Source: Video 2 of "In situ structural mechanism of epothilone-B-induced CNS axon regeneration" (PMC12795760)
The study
The authors grow pieces of thalamus from embryonic day 15.5 mice in culture, cut the axons that extend from them (axotomy), and use light and electron microscopy to test what the microtubule-stabilizing drug epothilone B (EpoB) does to the injured axons.

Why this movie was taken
It compares cut axons in two conditions, side by side. Left, orange label: axotomy with EpoB, added right after the cut (normally 1 nM). Right, teal label: axotomy without EpoB (control). Explants were 6-9 days in culture; axons were cut with a fine glass micropipette at least 250 µm from the explant centre, and the part beyond the cut was cleared away. The images are differential interference contrast, with no fluorescent marker. Yellow (left) and green (right) arrowheads mark axons to follow. The printed clock runs from 0 to 1790 s; the frame interval is not stated. Scale bar 20 µm.

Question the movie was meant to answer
How do the ends of cut axons behave during the half hour after axotomy, and does this differ with and without EpoB?

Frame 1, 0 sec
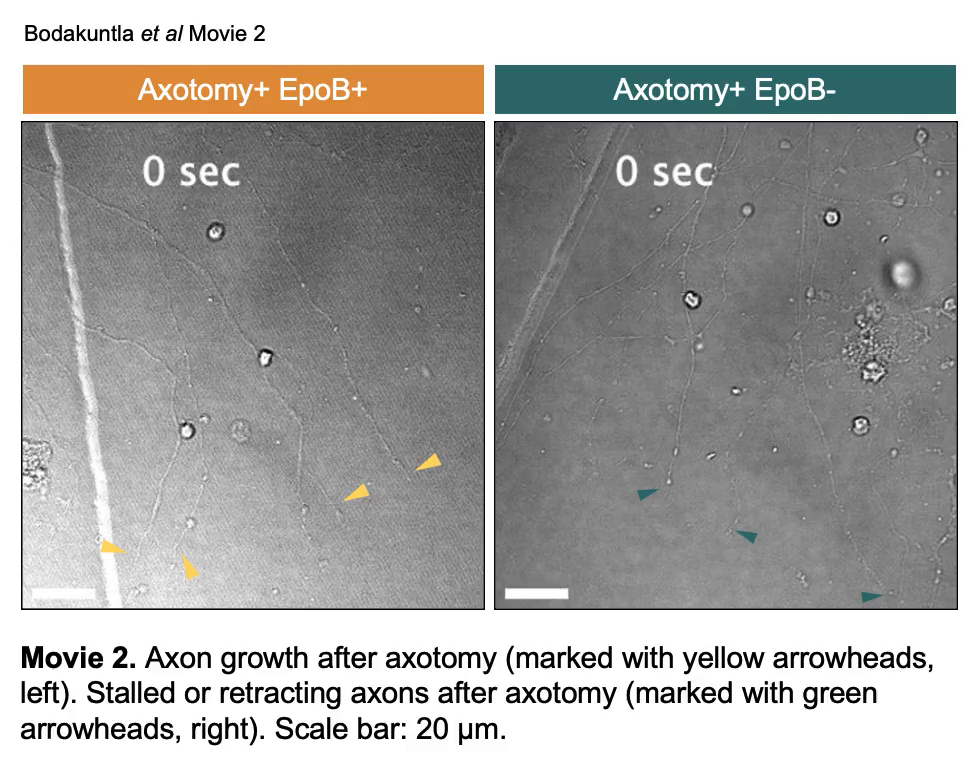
These are axons of embryonic mouse thalamic neurons, severed from their distal parts but still supplied by cell bodies in the explant, outside these fields. An intact axon is built around polarized microtubules, which support the shaft and carry motor-driven cargo. At its tip, a growth cone couples actin-driven protrusion and adhesion to microtubule advance. In other neurons, calcium entering at the cut drives proteolysis, resealing and a loss then rebuilding of the cytoskeleton (PMC7347967). The stump then either rebuilds a growing tip or becomes a stalled or retracting end. EpoB binds β-tubulin and stabilizes the lattice, so the comparison asks whether this favours regrowth within half an hour.

At clock zero, both cultures have long, continuous shafts with small varicosities, so the proximal axons have not broken up. Four tips are marked with EpoB and three without. The EpoB-treated tips are mostly thin; the more central of the two on the right is one arm of a forked axon and widens slightly at its end, but no broad growth cone is resolved. The second from the left ends in a small bead, and the leftmost control in a rounded swelling, possibly an early retraction bulb or accumulated material, so a swollen end alone does not separate the conditions. The caption announces growth with EpoB and stalling or retraction without it, but one frame shows neither. DIC shows axon outlines, not microtubules, so any stabilization must be inferred from tip behaviour.

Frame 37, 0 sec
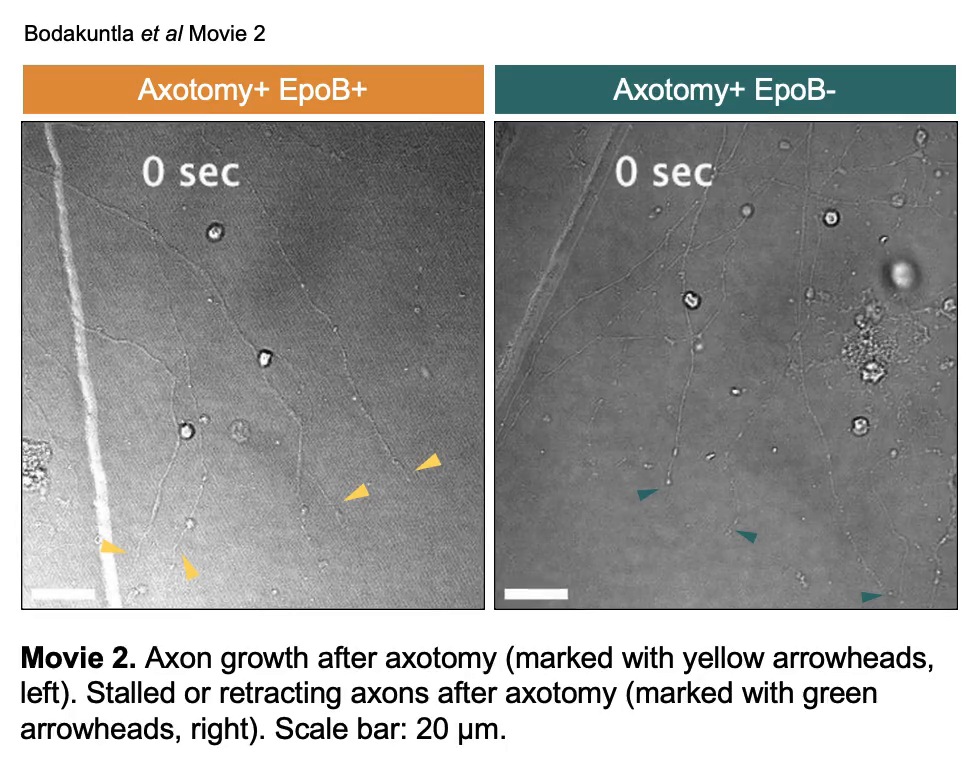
The axons have not measurably changed: the clock still reads 0 s, so no biological time has passed, and all seven marked tips and their shafts keep the same positions and outlines. This stillness is therefore not evidence of stalling in either culture; it only fixes the baseline from which advance or retraction can be judged.

At that baseline the control axons already differ from one another. The leftmost carries a second swelling about 10 µm behind its rounded end, which could be cargo held up near the cut or an ordinary varicosity. The middle axon is so thin that its beaded shaft can be followed only in pieces, probably because it is near the limit of DIC contrast rather than fragmented; it ends in a small bead beside its marker. Differences that existed before EpoB could act should not be credited to the drug.

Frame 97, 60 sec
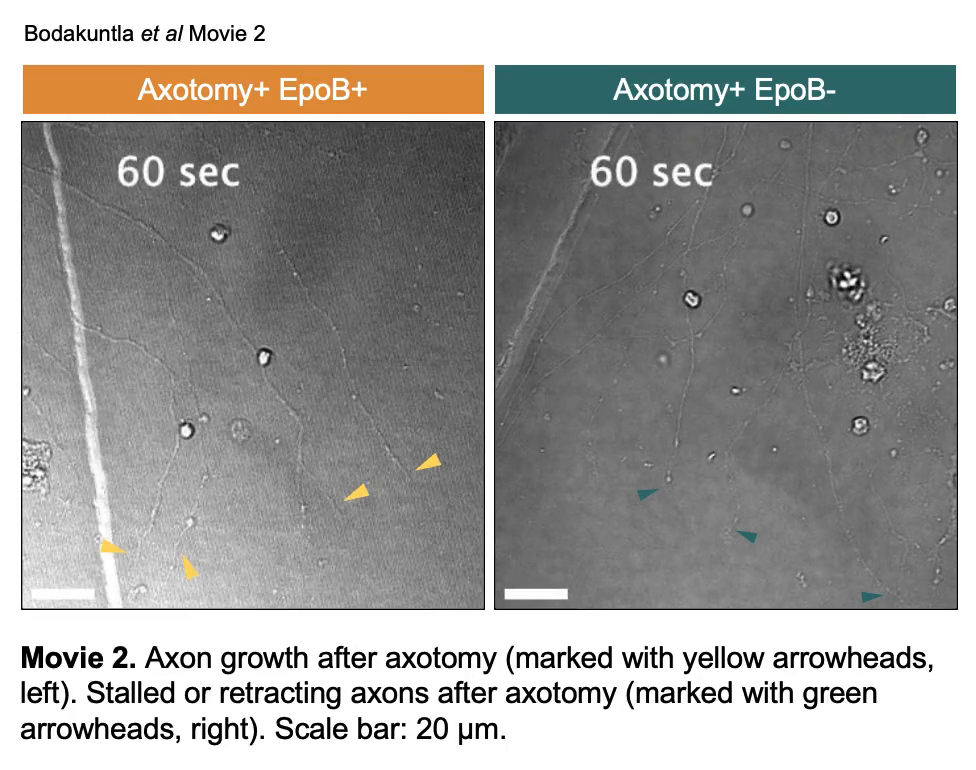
The leftmost control axon gives the first sign of change: the swelling behind its tip now lies roughly 3 µm closer to the cell body, while the rounded end has barely moved. The stretch between them is harder to see, as if axoplasm were withdrawing and leaving a thin, still-attached strand. Loss of microtubule support near the cut could allow actomyosin tension to pull the shaft back this way. Retrograde transport of a cargo-filled varicosity would also fit, and a slight focus change could exaggerate the thinning, so this is not yet clear retraction of the tip itself. The other two control tips hold their positions.

The four EpoB-treated tips show no resolvable advance, and their shafts remain continuous. This does not count against the drug: axons elsewhere typically extend by less than about 1 µm per minute, and a cut end may first need to reseal and reorganize its cytoskeleton.

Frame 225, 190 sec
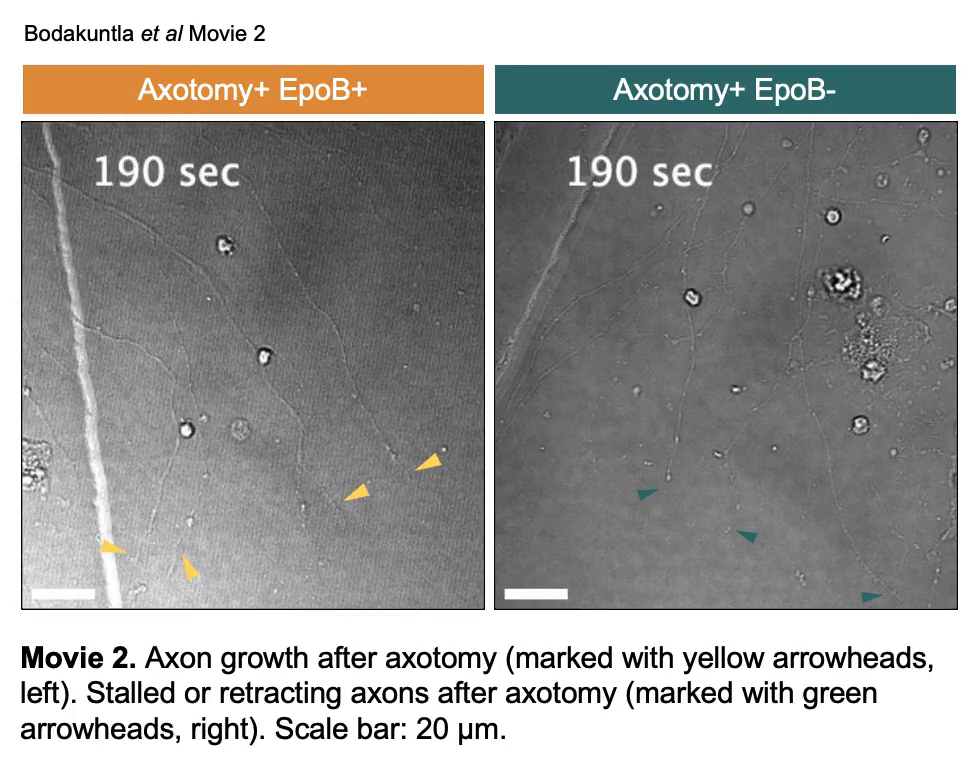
One EpoB-treated axon may be starting to lengthen by just over three minutes, while the best-resolved control tip stays put. The second treated axon from the left draws its end bead out into a tapered tip that lies about 2 µm farther along. The leftmost treated axon puts out a short foot to one side of its end. Local actin-driven spreading would fit both, though the steps are close to the resolvable limit. The two rightmost treated tips show no clear net advance; the more central one carries fine, changing projections at its end.

In the leftmost control axon, the rounded end stays within about 1 µm of its earlier place, and the stretch behind it is again visible as a continuous shaft leading to the second swelling. That weakens my earlier suggestion that axoplasm was withdrawing to leave a thin strand; the fading was probably mostly a focus effect. The swelling itself has crept about 1 µm more toward the cell body, far less than in the first minute. The other two control tips hold their positions. Shafts are continuous in both cultures. Resealing of cut axons elsewhere takes roughly 10-30 minutes (PMC7347967), so these stumps may not yet be fully sealed, which DIC cannot show.

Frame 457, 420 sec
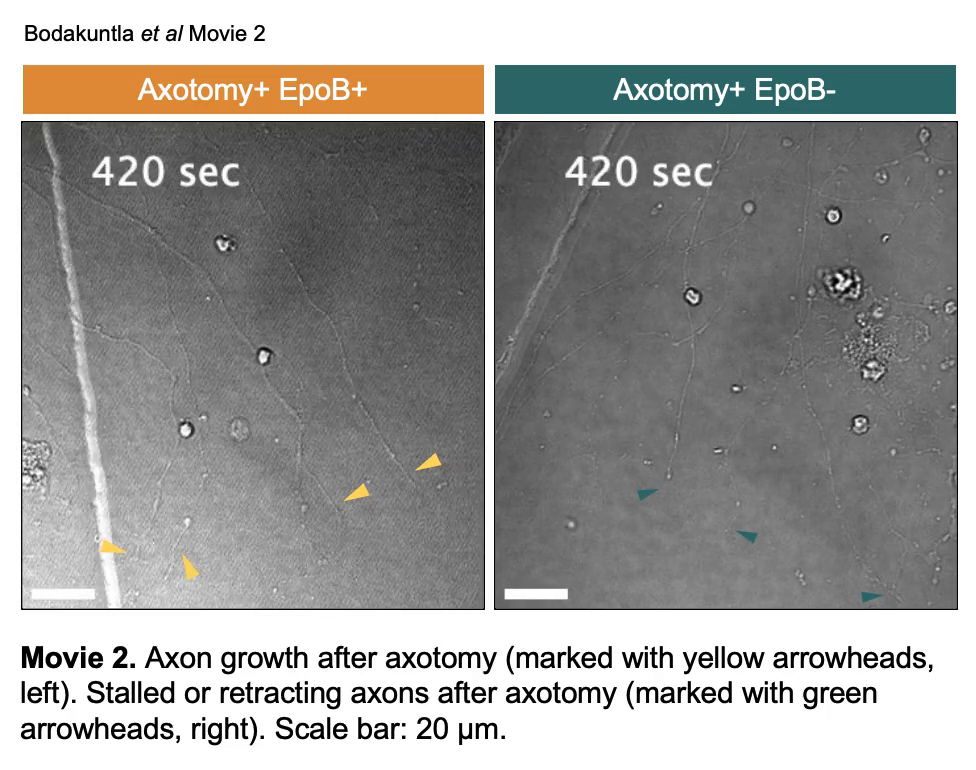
A difference between conditions is emerging. The second EpoB-treated axon from the left has kept extending, reaching about 4 µm beyond its starting point by 300 s and then slowing, and its small end bead travels with the tip. Advance of a compact tip, with the shaft continuous behind it, fits elongation better than a focus change. The two rightmost treated axons also end roughly 2 µm farther along as thin, fairly straight processes, a gain close to the limit of what can be scored. EpoB-stabilized microtubules may be supporting the shaft and letting membrane and cargo reach the tip, but DIC shows only the outgrowth. The leftmost treated axon ends in a small widened foot without net advance, perhaps a tip spreading before it moves.

The leftmost control axon keeps its terminal swelling and the one behind it within about 1 µm of their earlier positions, so it is neither regrowing nor progressively retracting. The middle control's end bead stays in place. The rightmost control's distal shaft is becoming more beaded, with no advance.

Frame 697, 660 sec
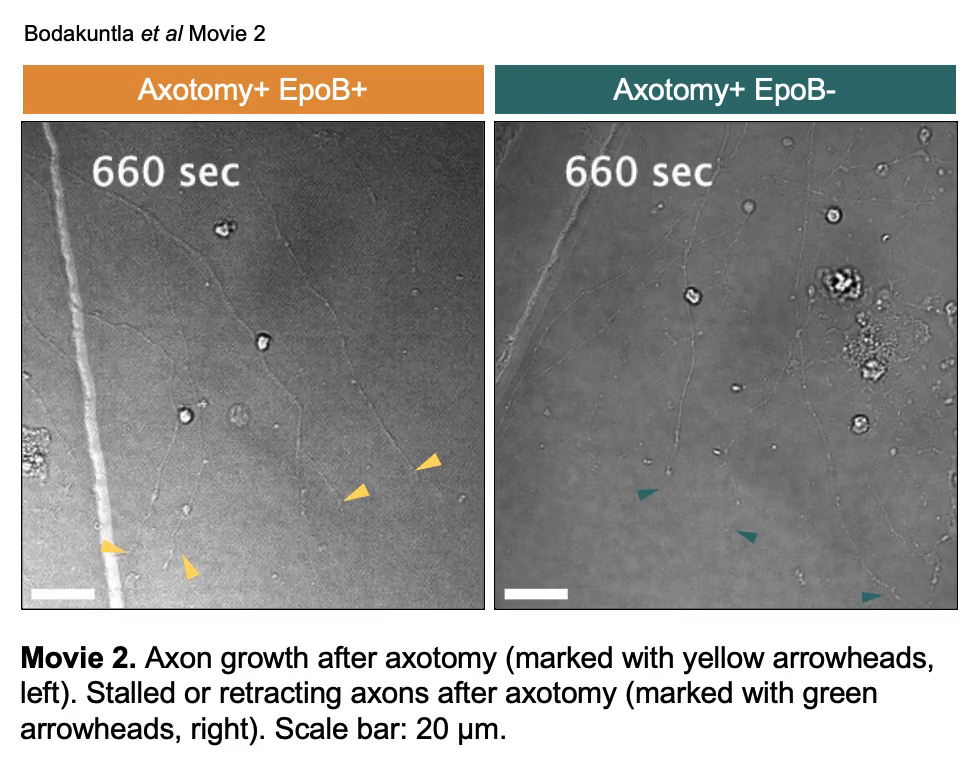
The more central of the two rightmost EpoB-treated axons now makes a clear extension. From about 460 s a fine process grows out of its blunt end, reaching 7-8 µm farther by about 610 s and finishing in a small spread tip, while the thicker shaft begins to fill in behind it. That is faster than steady axon elongation, so the lead was probably filopodium-like and actin-driven, with microtubules and axoplasm following; DIC cannot show which. The leftmost treated axon explores: a thin process about 6 µm long appears near 580 s, is gone by 620 s, and a new one points toward the thick bright strand beside it. The other two treated tips mostly pause, as axons elsewhere often do between bursts. The whole treated field jumps about 4.5 µm toward the explant near 650 s, so the tips' new positions beside their fixed markers are not retraction.

The leftmost control swelling moves back by less than 1 µm and does not regrow. The middle control keeps its end bead, and the rightmost gathers swellings near its end without advancing. In this interval only treated tips put out new processes.

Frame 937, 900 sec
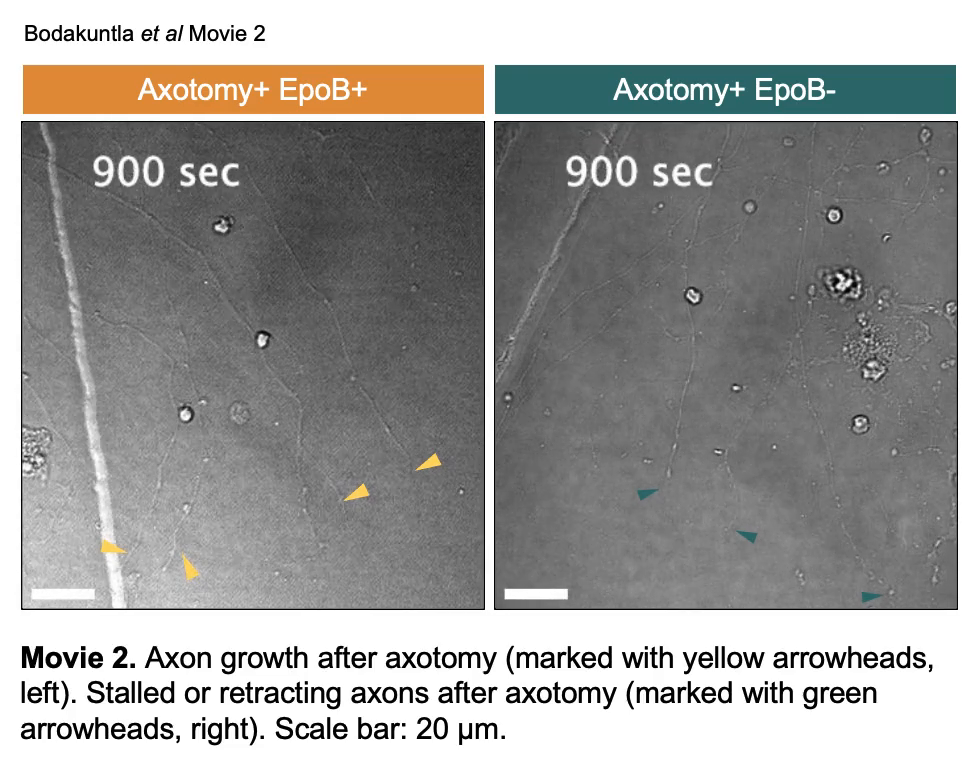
The two cultures now diverge in opposite directions. With EpoB, the leftmost axon extends a further 4-5 µm until it meets the thick bright strand beside it, and the second from the left gains about 1 µm. The rightmost axon begins to turn: its distal shaft bends, and near 780 s its end splays into fine projections across about 5 µm, consistent with a small growth cone, before narrowing again. The more central axon keeps its new length, and its formerly fine process becomes easier to follow, probably because axoplasm is filling it. Stabilized microtubules could be invading these processes, which DIC cannot show.

Without EpoB, the rightmost axon shortens. Swellings near its end merge into one round bulb about 2 µm wide by 840 s, and the bulb moves back roughly 3 µm, as in a retraction bulb. In the middle control a swelling travels about 15 µm toward the cell body in bursts, probably a packet of organelles carried by retrograde transport, while the end bead stays put. The leftmost control remains stalled; the swelling behind its tip has split, and one part has moved about 3 µm forward. Transport therefore continues in both directions in stalled axons.

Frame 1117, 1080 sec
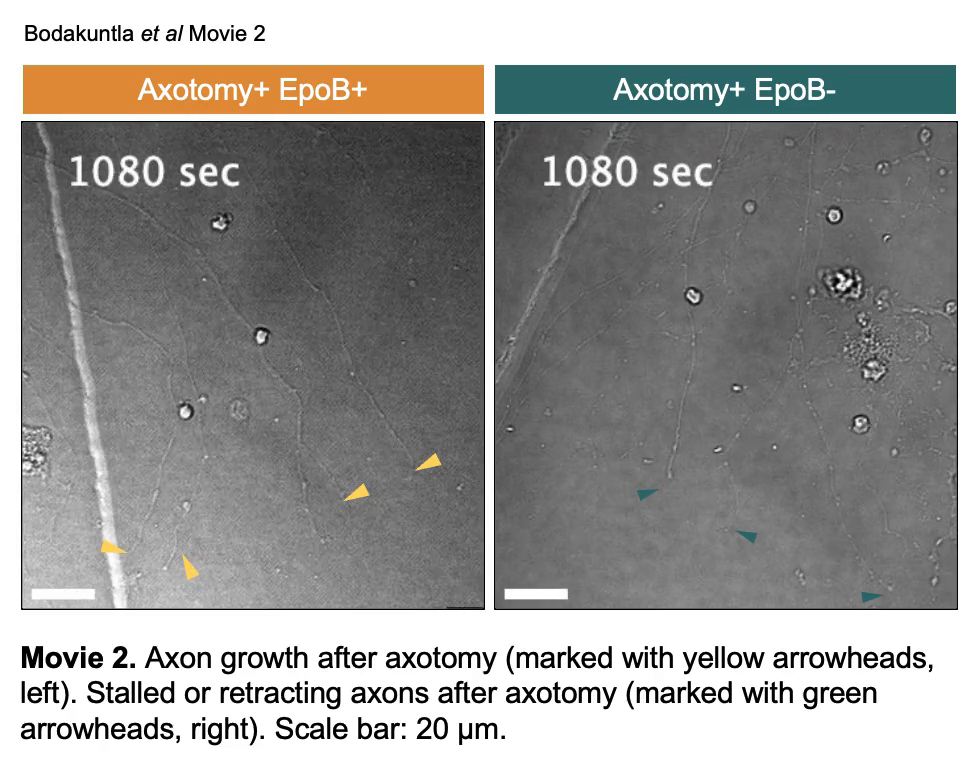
The rightmost EpoB-treated axon adds about 3 µm over these three minutes, its end passing the bend as a fine process that forks slightly at 1080 s. A tip that turns and forks while it lengthens is behaving like a small growth cone, probably with actin exploring and the shaft following. The other treated tips mostly pause: the second from the left gains less than 1 µm, the more central one keeps its length, and the leftmost stays where it met the bright strand. None gives back what it gained, which stabilized microtubules might help with, though this interval does not test it.

Without EpoB, the rightmost axon's terminal bulb stays compact and slips back about another 1 µm. Slow retraction fits loss of microtubule support against actomyosin tension, but DIC shows only the movement. The middle control's travelling swelling continues about 6 µm farther toward the cell body, and its end bead does not move. The leftmost control still ends in its swelling within about 1 µm of its earlier place: stalled, but with its shaft intact.

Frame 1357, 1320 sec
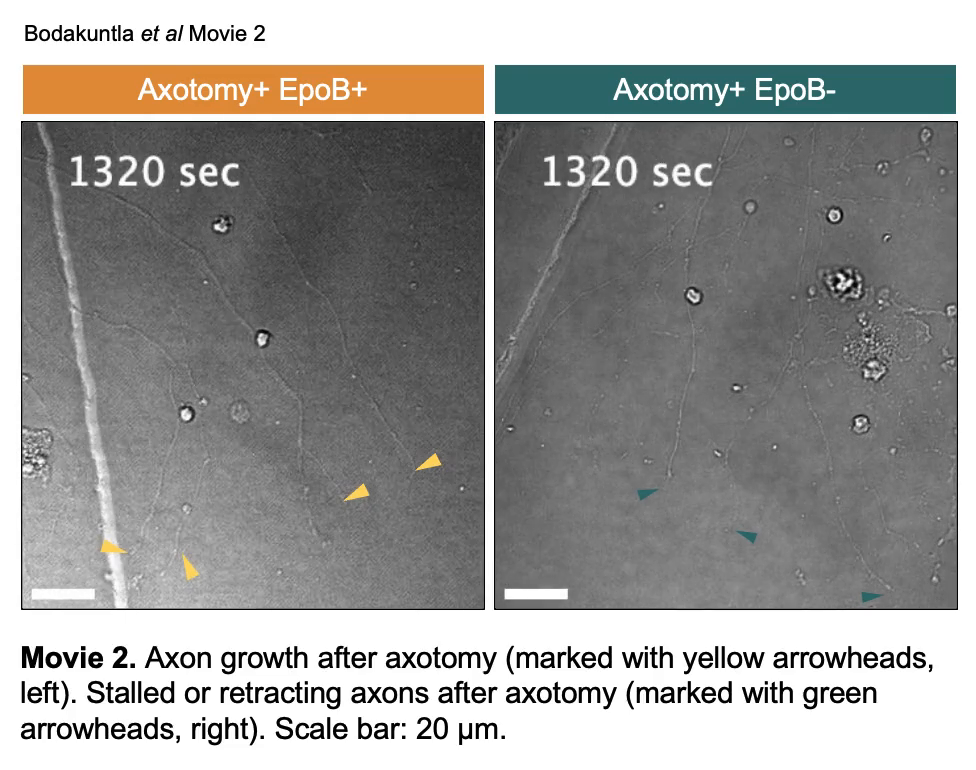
The rightmost EpoB-treated axon completes its turn. By about 1260 s its distal part curves back toward the neighbouring axon as a distinct process roughly 5 µm long, ending by 1300 s in a small club. It lies in line with the shaft, so it is the axon's own tip rather than nearby membrane. The second treated axon from the left resumes, gaining about 1.5 µm with its end bead still at the tip. The more central axon keeps its fine extension, and the leftmost stays against the bright strand. The unmarked arm beside the more central axon builds up a compact swelling at its end without advancing, so even with EpoB not every ending grows; that swelling could be cargo accumulating behind a stalled tip.

The rightmost control's bulb slips back about 1 µm more while its shaft stays continuous, so it is shortening rather than breaking up. The leftmost control keeps its terminal swelling in place, now stalled beyond 20 minutes, and the swelling behind it disperses along the shaft. Redistribution of held-up cargo would fit, yet the tip does not advance. The middle control's end bead holds.

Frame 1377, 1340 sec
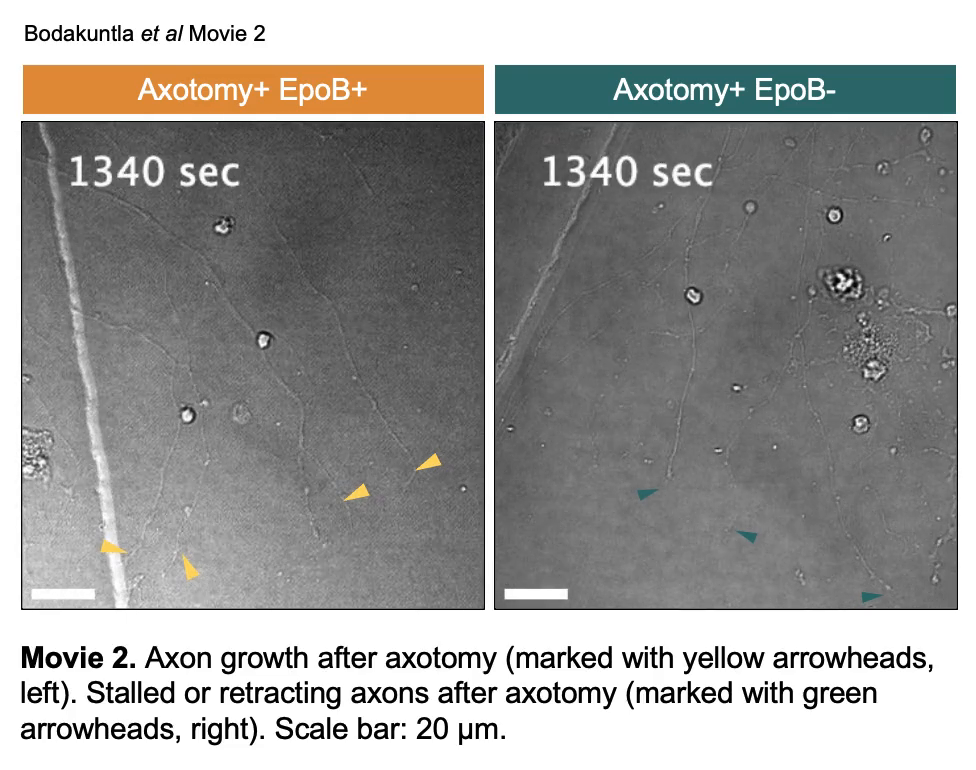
The axons do not measurably grow or shorten in these 20 s, too short for the usual pace of elongation to be resolved. The more central of the two rightmost EpoB-treated axons shows its fine end clearly, running about 10 µm past its marker. That length was already there, so its clearer outline is a matter of contrast, not new growth.

The rightmost treated axon keeps its turned end with the small club, and the second from the left its end bead. The leftmost remains against the bright strand, and the unmarked arm still ends in a compact swelling.

The leftmost control keeps its terminal swelling and remains stalled. The rightmost control keeps its bulb where it was, and the middle one its end bead.

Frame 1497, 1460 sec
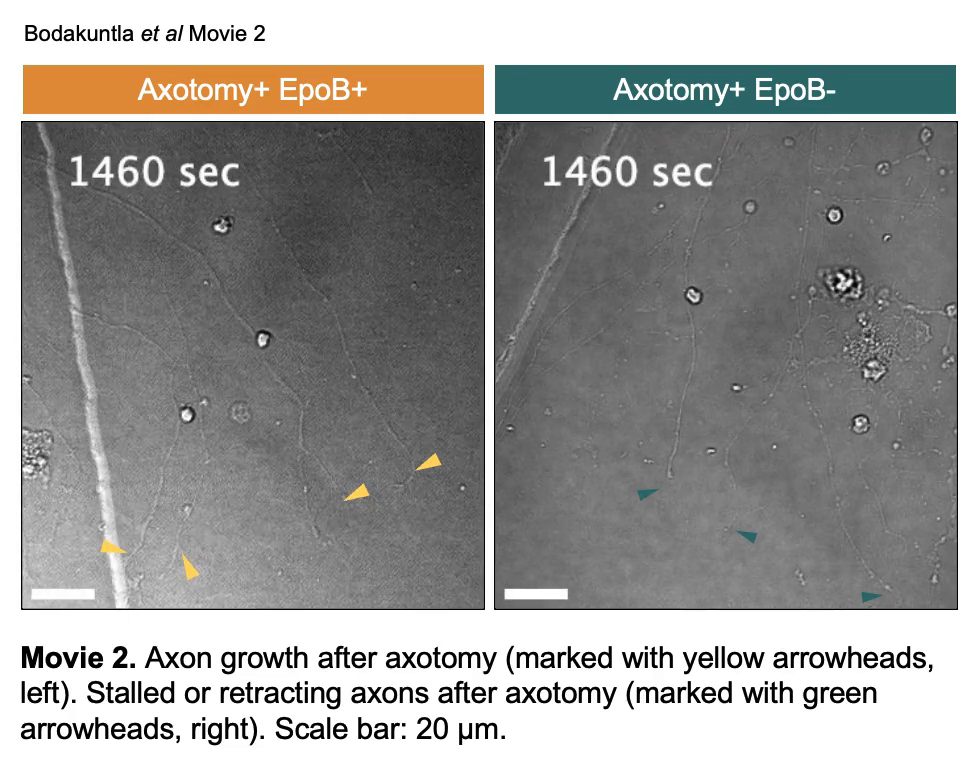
The rightmost EpoB-treated axon has the most active tip in this interval. From its turned end a fine process shoots toward the neighbouring axon, reaching 7-8 µm by 1440 s, and draws back to about 5 µm by 1460 s, while nearby debris and shafts barely move. Reach of that length within two minutes is much faster than shaft elongation and fits a filopodium, probably driven by actin; the thicker turned segment behind it does not lengthen clearly.

The more central axon keeps its fine end at the same length. The second from the left gains about 0.5 µm, continuing its slow advance, and the leftmost persists against the bright strand.

The leftmost control retains its rounded end, now stalled for over 24 minutes. The rightmost control's bulb pauses without recovering its lost length, and the middle control's end bead still holds. No control tip sends out a comparable long process.

